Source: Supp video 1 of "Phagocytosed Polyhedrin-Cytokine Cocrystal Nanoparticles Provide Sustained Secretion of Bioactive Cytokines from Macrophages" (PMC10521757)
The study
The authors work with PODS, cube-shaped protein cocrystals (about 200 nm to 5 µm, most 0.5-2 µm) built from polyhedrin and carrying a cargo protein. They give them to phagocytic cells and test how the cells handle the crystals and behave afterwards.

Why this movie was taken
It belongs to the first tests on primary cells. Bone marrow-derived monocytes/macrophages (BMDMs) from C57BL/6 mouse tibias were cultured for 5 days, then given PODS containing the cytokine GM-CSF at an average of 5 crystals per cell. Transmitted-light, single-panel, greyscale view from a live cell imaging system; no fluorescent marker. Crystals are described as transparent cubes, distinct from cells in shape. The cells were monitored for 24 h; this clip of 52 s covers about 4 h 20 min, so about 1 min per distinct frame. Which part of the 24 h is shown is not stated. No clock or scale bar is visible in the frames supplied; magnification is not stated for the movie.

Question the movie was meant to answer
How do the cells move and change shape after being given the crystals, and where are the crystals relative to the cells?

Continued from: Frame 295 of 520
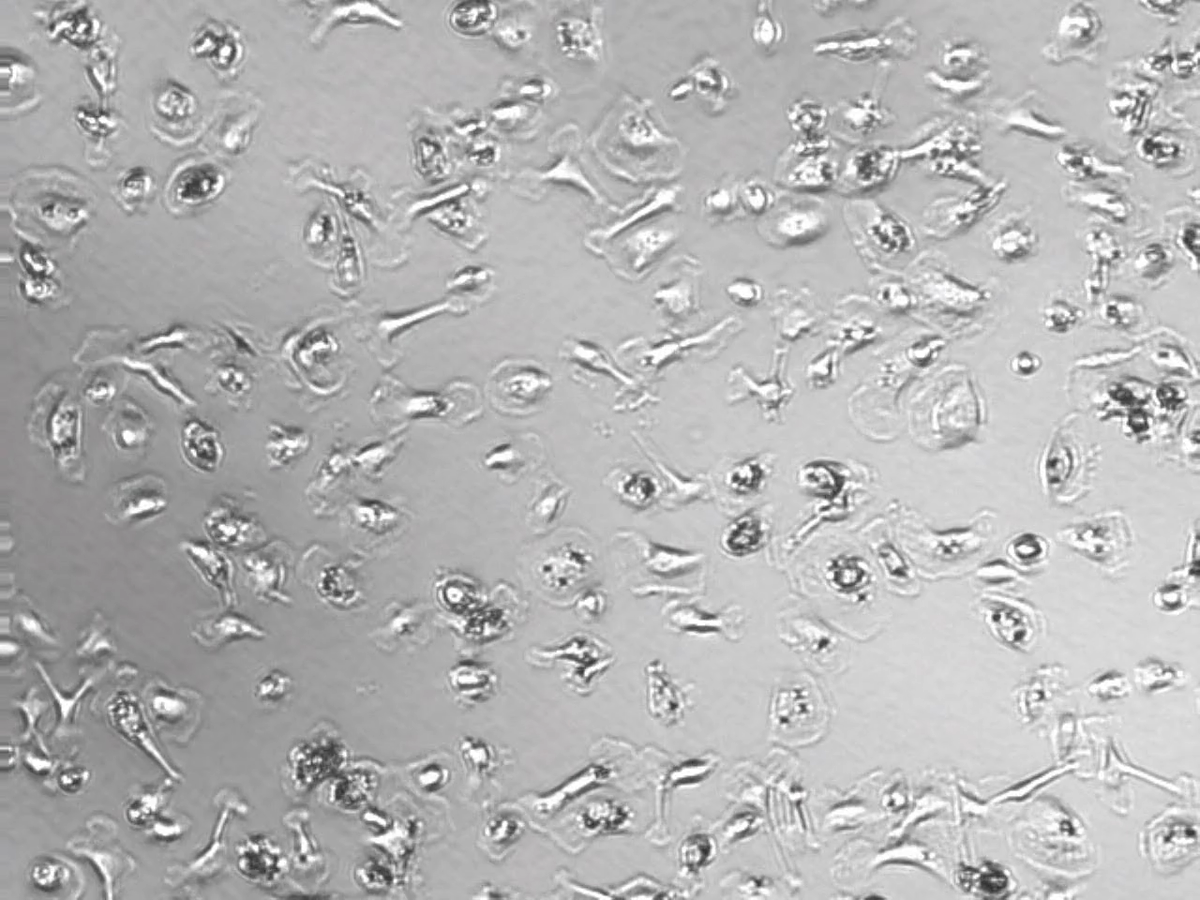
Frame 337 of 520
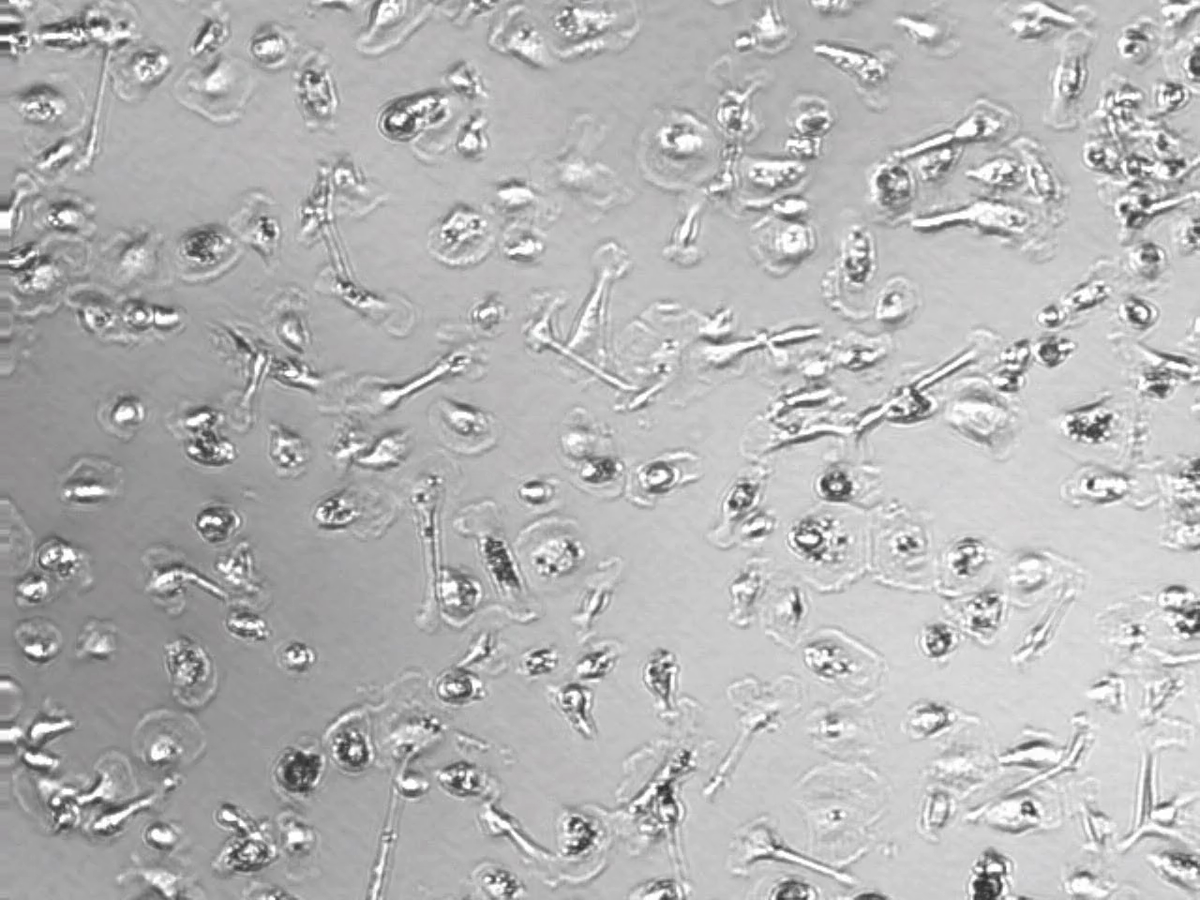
Over these 21 minutes the macrophages build and hold new struts as well as losing them. On the right, the neighbour whose lamella overlapped the broad pale cell stretches into a granular rod, then a thin, straight shaft, within about 10 minutes. Its lower lamella narrows as the shaft lengthens, probably because both ends adhere while the body is under tension. A dark granular cell comes up against the shaft and moves along it, keeping its grains. Near the centre, two cell arms meet at a foot that holds for most of the interval, whereas a long process lower down collapses to a short tail in under 4 minutes.

The tight group of dark cells loosens, and one spreads a clear lamella around clustered, discrete grains before drawing in again. Another granular cell elongates with its grains packed along its body. Visible cargo thus rearranges with cell shape; the flat central macrophage still keeps its grains in place. PODS remain likely, but internalisation is unproven.

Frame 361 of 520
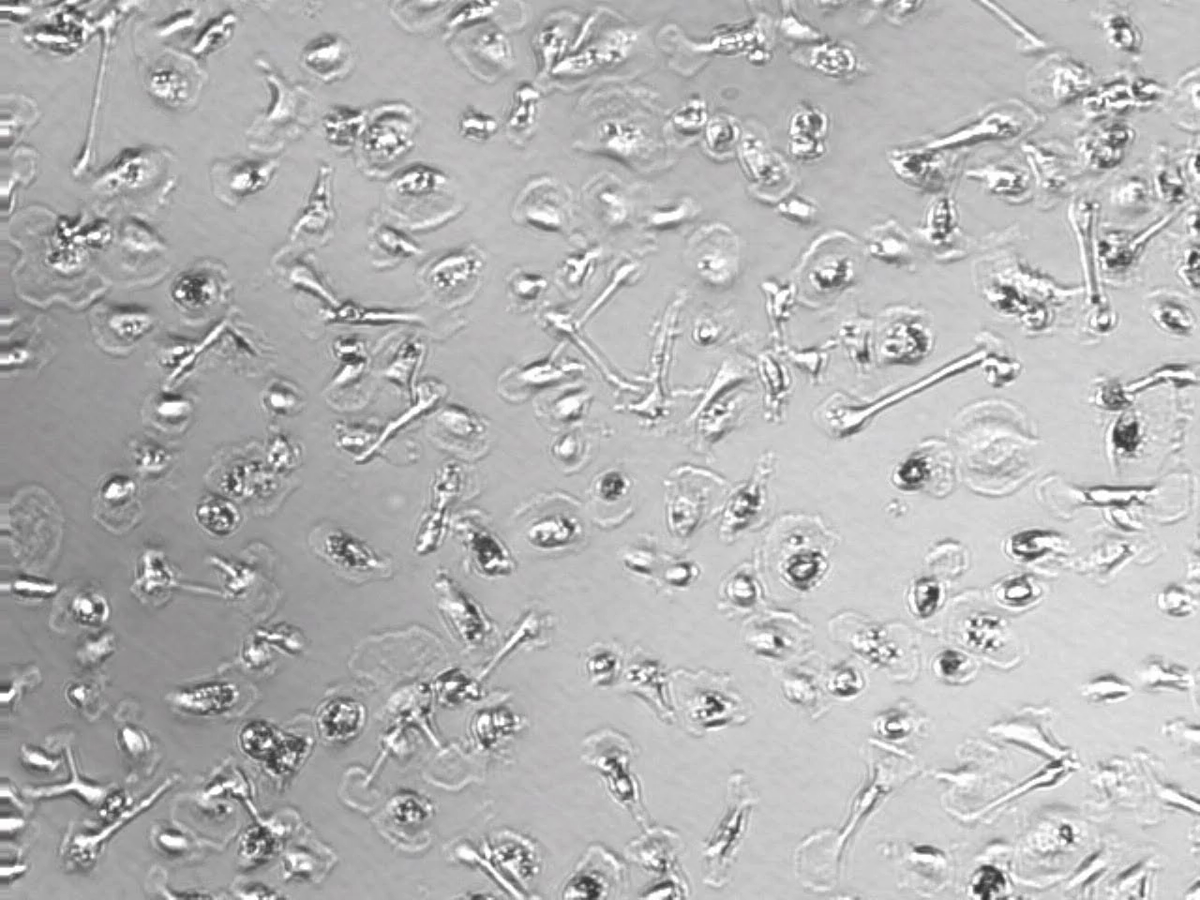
The macrophages are separating load-bearing processes from cells that merely rest against them over these 12 minutes. On the right, the dark granular cell riding the shaft steps off its side and spreads a lamella around its grains by about 6 minutes, while the shaft stays taut, so that cell was a passenger rather than part of it. The kinked arm joined to the shaft's lower end parts at about the same time and shortens, probably by recoil. The shaft then straightens into a dumbbell with a small lamella at its foot; several small granular cells line up beyond its upper end, then scatter.

Nearby, a rod-like cell keeps a lamella at each end, as expected when two balanced fronts hold a body under tension, and a new shaft lengthens within about 4 minutes. A long lower process collapses in less than 4. The broad pale cell ridges up and re-spreads again.

Grains follow their cells through all this, with no transfer evident; whether they are internal PODS is still unresolved.

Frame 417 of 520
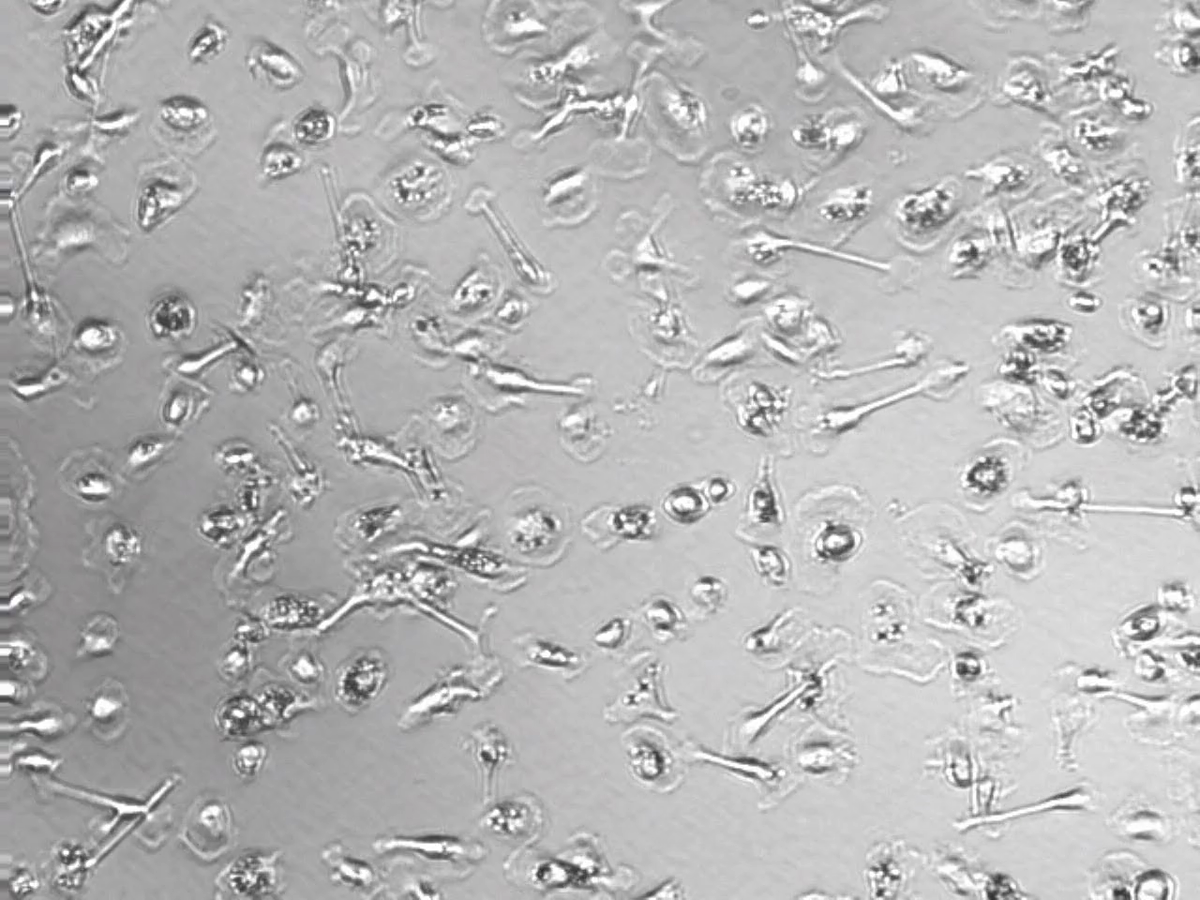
The macrophages build tension slowly and lose it quickly over these 28 minutes, with stable anchors beside fast cyclers. On the right, the rod-like cell with two fronts draws out into a long thin shaft, lengthening over about 10 minutes and then staying taut, as expected if both ends hold while cytoplasm thins between them. The nearby dumbbell shaft stays anchored as granular cells pass its upper end, and shortens only in the last few minutes. At upper left, what looks like one granular cell stretched between two arms comes apart after about 18 minutes. One arm keeps its own foot and goes on as a separate small body, so these were probably two cells pulling end to end. The granular one stays taut on its remaining arm for another 6 to 7 minutes, then collapses into a cluster within about 2.

The broad pale cell contracts and re-spreads twice while shifting toward the granular cells, so its cycling can accompany net migration. In the lower-left group, a broad fan gives way to two taut arms, probably on the same cell.

Two dark macrophages hardly migrate, one extending a broad veil with its grains still central. A small group of particles stays fixed on bare substrate beside them, possibly uncaptured PODS or debris.

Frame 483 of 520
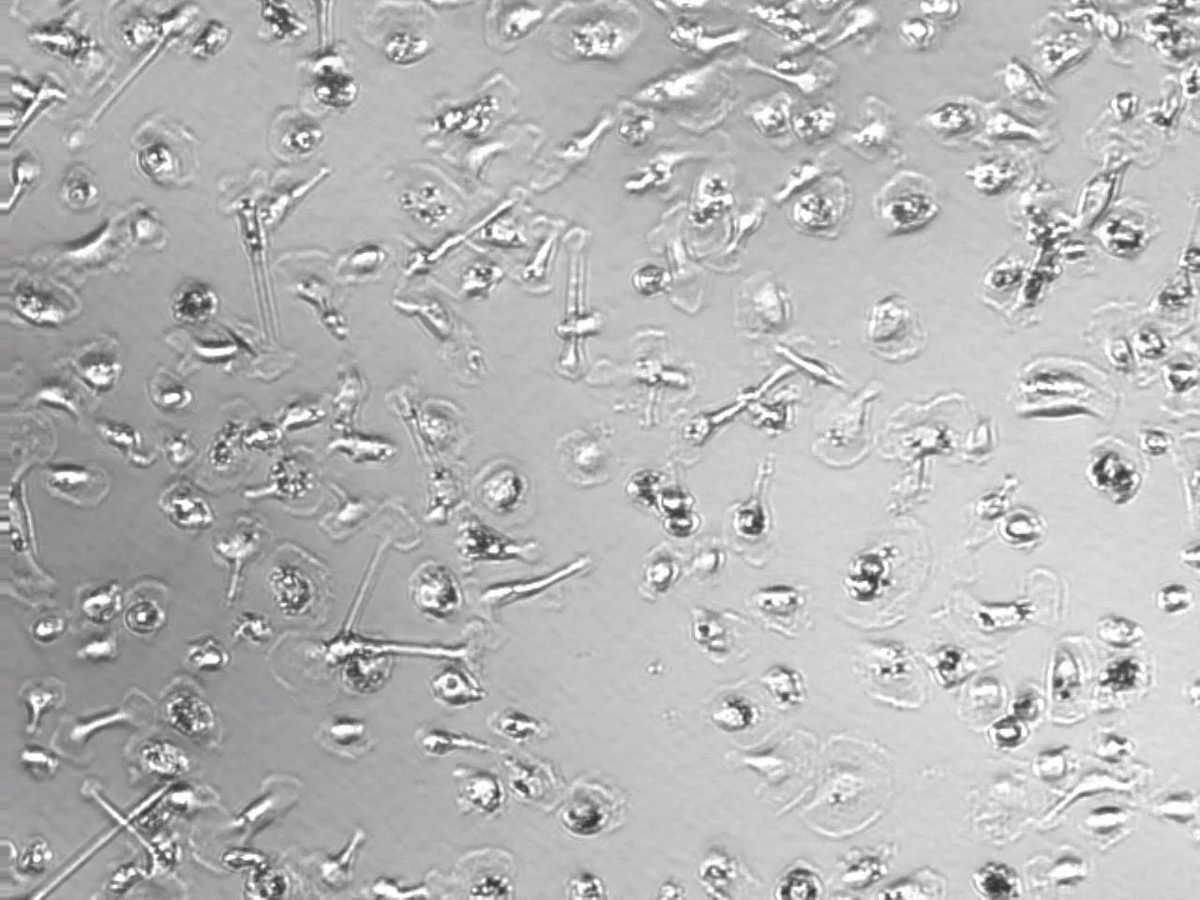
The macrophages renew their tension-bearing processes rather than settling down over these 33 minutes. A thin shaft above the central-right cells lengthens for about 11 minutes, holds briefly, then bends and recoils within about a minute and a half, a far faster loss than its growth. The shaft at the far right stays taut for roughly 16 minutes, turns wavy beside a dark granular cell and is gone about 7 minutes later. That loss of straightness suggests tension fell before the shaft was withdrawn. Left of centre, a cell throws out two nearly perpendicular arms with spread feet within about 6 minutes, and both then hold; the lower-left group ends with two crossing struts in place of its earlier V.

The broad pale cell re-spreads to a disc, then folds into thick parallel ridges, so its contractile cycling has not slowed. One dark macrophage barely shifts yet broadens its veil, its dark material still central. Stable position thus does not mean inactive protrusion. Grains keep following cell bodies, with no obvious trail, as retained PODS would, though internalisation remains unproven.

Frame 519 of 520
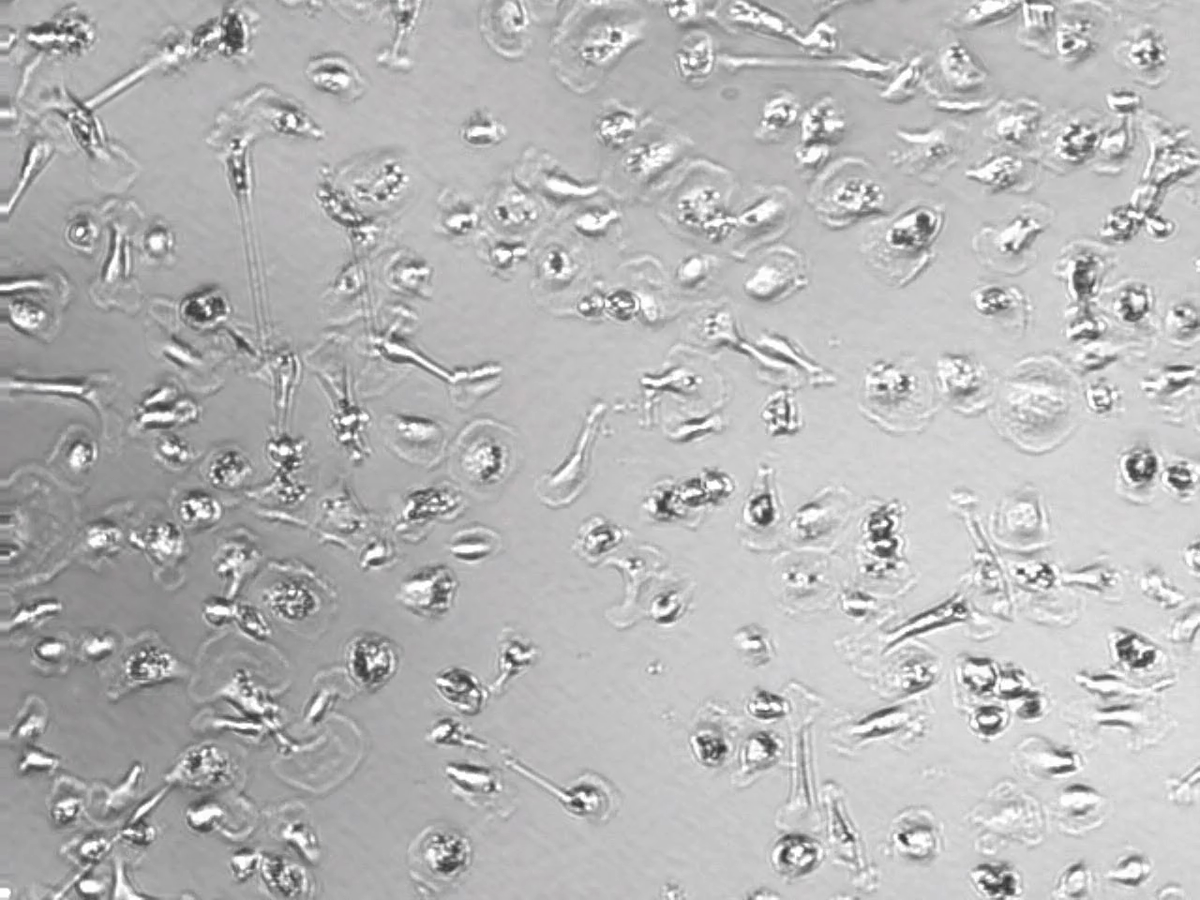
The macrophages are still converting between taut processes and broad sheets in these last 18 minutes, with no sign of settling. Left of centre, the two-armed cell holds both spread feet for about 6 minutes, loses its arms over roughly the next 6, and ends as a compact granular body between two wide lamellae. Lost anchorage thus led to renewed protrusion. A long shaft forms among the upper cells and stays taut, while the older upper-left shaft holds throughout, so adhesion lifetimes remain very uneven.

The broad pale cell opens from ridges to a disc, narrows, then opens again. The veiled dark macrophage on the right draws in, its dark grains bunched into a short column. Another very dark macrophage near the lower centre crawls away still loaded, while the fixed particles nearby stay uncaptured.

Overall, visible granular material mostly stays with motile cells, consistent with retained PODS, but this view cannot prove internalisation or GM-CSF release.

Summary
Bone marrow-derived macrophages and monocytes move by pushing out lamellae, anchoring them and contracting against the anchors. In macrophages generally, actin drives the protrusion and myosin the pull; neither is labelled here. Throughout about 4 h 20 min, the cells alternated between compact bodies, broad discs and long, straight processes. A very long tether was present from the start, thickened by about 25 min, lost its thin distal part at about 61-64 min and shrank to a stump on one cell by about 73 min, behaving as a contractile process rather than a stable bridge. Long processes were abundant near 54 min, and several were lost by 90 min. Others held much longer, such as the lower-right spindle, which collapsed at about 137-141 min; new ones were present at the end. One broad pale cell repeatedly folded and re-spread, often within minutes. Clusters formed and dispersed, without evident fusion. Dark granules generally moved with their cells and rearranged with cell shape, while heavily granular cells still spread and crawled. The population never settled.

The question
The movie answers the movement part clearly: the cells remain motile and change shape between rounded, spindle and spread forms (frames 1, 109, 181, 295 and 519). It answers crystal location only partly. Discrete dark grains lie over cell bodies within clear lamellae (frames 159 and 295), travel with cells, and leave no obvious trail. This fits cell-associated, probably engulfed PODS. Not everything is collected, however: at least ten very small particle groups stay fixed on the substrate from the first frames to the last, although cells repeatedly pass over many of them. These could be uncaptured PODS, debris or surface marks; in microglia, some PODS stay extracellular after 24 h (PMC11122724). Cubes are not confidently resolved, and internal crystals cannot be separated from surface-bound ones or vesicles. Without a crystal-free control, neither the motility nor the shape changes can be attributed to PODS or GM-CSF.

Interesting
First, the broad pale cell cycles between ridged and flat forms from the first hour to the end. Between about 48 and 86 min it was broadly spread roughly every 8-10 min. It may be a contractile oscillator, perhaps driven by Rho-myosin feedback. I am confident of the cycling, less so of unbroken identity over the whole movie, and unsure of mechanism. Blebbistatin or a ROCK inhibitor, with a RhoA biosensor, would test it.

Second, long processes take minutes to build and stay taut, then many recoil within half a minute to three minutes; several in different places failed at about 60-67 min. This suggests stored tension released by adhesion failure, possibly with a shared trigger. It would fit the finding that macrophages lacking RhoA and RhoB retract tails and membrane extensions poorly (PMC4848558). I am fairly confident of the tension, but the clustering could be chance or a disturbance. Laser cutting, traction microscopy and counting failures over time would test these.

Third, granular content varies widely between neighbours, yet heavily granular cells still spread and migrate, and some particles are never taken up. Uptake may be uneven without blocking motility; in microglia only 20-40% of cells held PODS after 24 h (PMC11122724). I am moderately confident, since neither the grains nor the fixed particles are proven PODS. Labelled crystals with outside-only staining, plus tracking against crystal number and cargo-free controls, would test this.

